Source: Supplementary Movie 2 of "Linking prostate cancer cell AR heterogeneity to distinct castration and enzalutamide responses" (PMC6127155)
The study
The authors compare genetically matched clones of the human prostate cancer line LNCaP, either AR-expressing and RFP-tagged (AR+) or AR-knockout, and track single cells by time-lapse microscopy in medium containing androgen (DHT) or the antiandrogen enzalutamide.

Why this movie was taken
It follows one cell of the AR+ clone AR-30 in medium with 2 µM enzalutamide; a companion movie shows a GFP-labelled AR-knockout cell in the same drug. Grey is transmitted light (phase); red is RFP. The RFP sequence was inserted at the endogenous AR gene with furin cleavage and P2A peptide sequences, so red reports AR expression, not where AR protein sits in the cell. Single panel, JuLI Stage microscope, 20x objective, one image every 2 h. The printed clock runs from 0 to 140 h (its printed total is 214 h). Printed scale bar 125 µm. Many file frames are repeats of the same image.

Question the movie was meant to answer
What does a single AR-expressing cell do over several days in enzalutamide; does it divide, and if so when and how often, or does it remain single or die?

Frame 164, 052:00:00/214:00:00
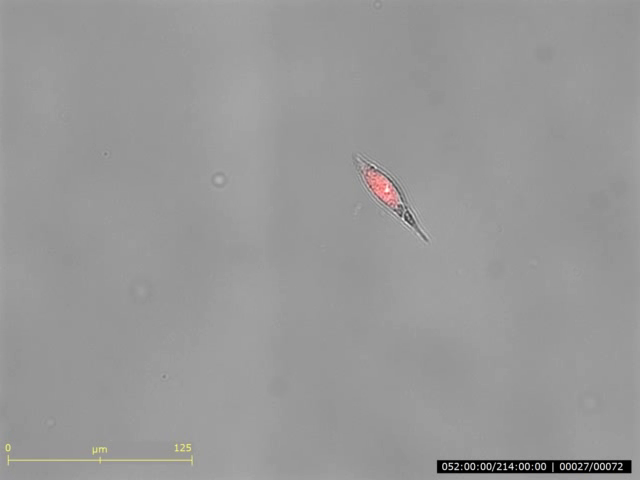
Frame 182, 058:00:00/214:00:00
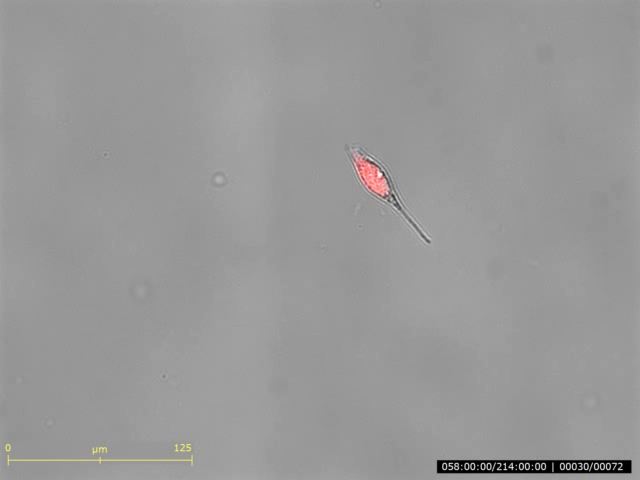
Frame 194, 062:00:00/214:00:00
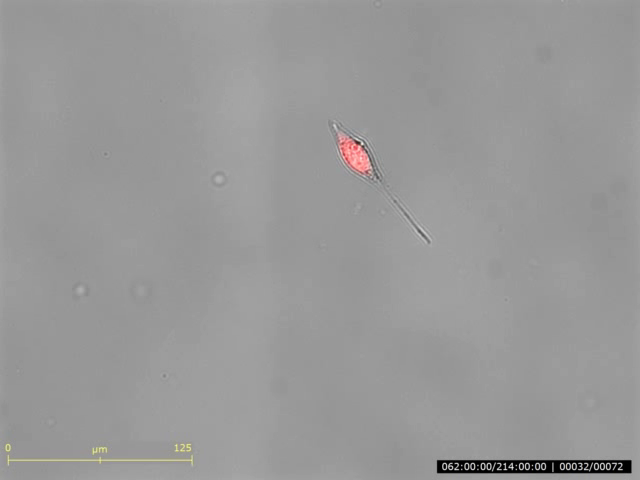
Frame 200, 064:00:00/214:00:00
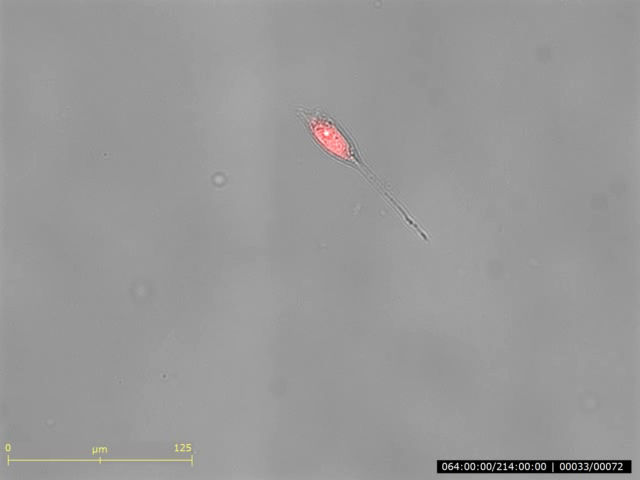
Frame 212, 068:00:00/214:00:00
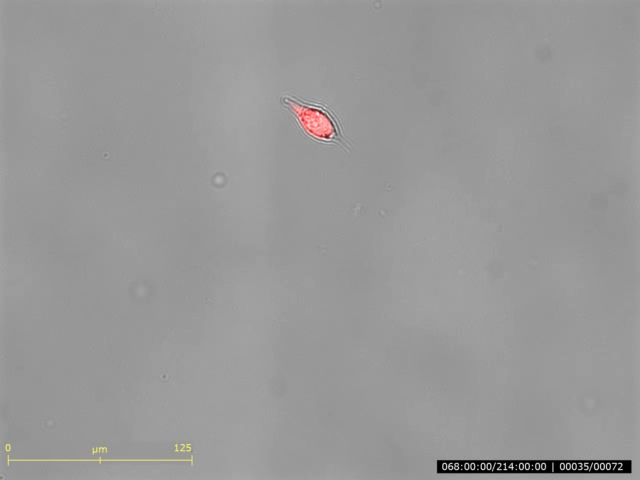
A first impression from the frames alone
After its tail tore free, the cell sent a new arm back to nearly the same anchor site. Seen: the process tip holds one spot from about 46 to 64 h and is released by 66 h. The cell moves away and reverses. By 74-78 h its new arm ends within a few micrometres of the old anchor, by eye on the contact sheets. The opposite tip also revisits a similar limit at 68, 86 and 140 h. The notes describe shuttling along one axis but not this return to the same endpoint. Inference: the cell may follow a retraction fibre or deposited matrix, or keep an adhesive remnant as a target, so its path would be stored on the substrate. Known from other work: isolated epithelial cells can be guided by matrix they deposit. A coating defect or scratch with two sticky spots is a strong alternative.

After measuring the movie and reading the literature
Released cell tail returned to its anchor once
A lone prostate cancer cell let go of the dish with its long tail, moved off, turned round and grew a new arm that stopped within about 1-2 micrometres of the old attachment point, but this was the only one of eight usable arm retractions in the movie to be followed by so exact a return.

What could not be tested comes first. Whether material on the dish guided the arm needs ablation or staining, which this file cannot give. The one general test available went against a rule: of eight usable retractions of 15 px or more in this cell, one was followed by a return within 4 px (after dropping one segmentation loss shown by).

That one return is real. A single AR-expressing LNCaP cell held the dish with a long process until 64 h, released by 66 h and withdrew its tip about 75 µm. It reversed, and at 74, 76 and 78 h its new arm ended 0.3-1.3 µm from the 58-60 h tip and about 3 µm from the 64 h tip (64-72 h by eye). Drift was under 0.3 px. The first anchor was not fixed; it crept 6-7 µm inward from 40 to 60 h.

By chance, a walk along the cell's own axis reaches its maximum that close in 1.7% of runs. Across eight or nine retractions that becomes roughly 13-14%, so coincidence stays a serious rival.

The pixels give some physical support. The site was blank before the cell arrived and carried a faint streak just after release, gone by 70 h. At 72 h a thin line ran ahead of the arm and faded just past the anchor. It may be an old retraction fibre or a fresh filopodium. After the second release a dense remnant stayed to the end, so this cell does leave residue. No visible scratch was there; an invisible coating patch is possible.

Other evidence is mixed. In movie 1 an AR-knockout cell's tip returned to within 2-3 µm after a partial retraction. In movie 4 an AR-30 cell did so loosely, about 7 µm, by eye. In movie 3 trails were not revisited in frames viewed. Against: the stronger remnant from 80 h was never reached again in 60 h, an earlier hold at 26 h was passed without stopping, and the upper tip made no precise next return in four chances. Nothing here concerns AR status or enzalutamide, as there is no drug-free movie.

The reading kept is narrow: in this one event, respreading over the cell's own short-lived residue is the likeliest account, about 45%, as inference. The source paper uses the movies for division and death only. The principle is published: isolated cells return to footprints they deposit, and daughters respread along retraction fibres. What remains is a single well-measured example, of low to modest interest.

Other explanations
1. Chance in a cell shuttling on one axis: about 35%. For: 1 of 8 retractions; roughly 13-14% chance of at least one such hit at 1.7% each. Against: three consecutive images at the spot; a line ending there. A fixed-length limit is unlikely, because the far end differed, (345,146) at 58-60 h and (292,105) at 76-78 h.
2. Pre-existing sticky spot or scratch: about 13%. For: an invisible patch would hold the tip twice. Against: nothing visible before arrival; the first anchor crept 6-7 µm.
3. Secreted matrix footprint without membrane: about 5%; cannot be separated here.
4. Artefact of drift, splicing or compression: under 2%.

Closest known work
Nearest: PMC8257581 (opened). Isolated MDCK and Caco2 cells on printed tracks deposit fibronectin/laminin footprints, stay in visited areas and reverse at the edge. Same: self-made substrate memory and reversal. Different: whole-cell motion with overshoot, many cells, tested with conditioned substrates. Left as new: one LNCaP arm on an unpatterned dish stopping at its old tail anchor, once.
PMC7614879 (opened): daughters respread along retraction fibres to the mother's footprint; same cue, but after mitosis.
PMC10431708 (opened): cancer cells follow membrane tracks left by fibroblasts; another cell's tracks.
PMC10165398 (not opened; abstract opening): interphase rounding forms retraction fibres; no return seen in that text.
PMC7153896 (not opened): quasi-periodic migration on microlanes; reversal at pattern ends.

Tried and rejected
A whole-movie median background made a false bright spot at the anchor; replaced by early images. Automatic tips at 62-72 h lost the thin process, so they were read by eye. Tip values at 0-2 h in a check follow the scale bar and were not used. A fibre explaining the later stop near (367,172) was sought at 80-84 h and not found. The bright ring near (365,195) in a check is the early cell in the background. Rejected: the remnant as a lasting target, and precise return as a general rule (1 of 8). My first estimate of 60% for residue guidance was lowered to 45% after this count.

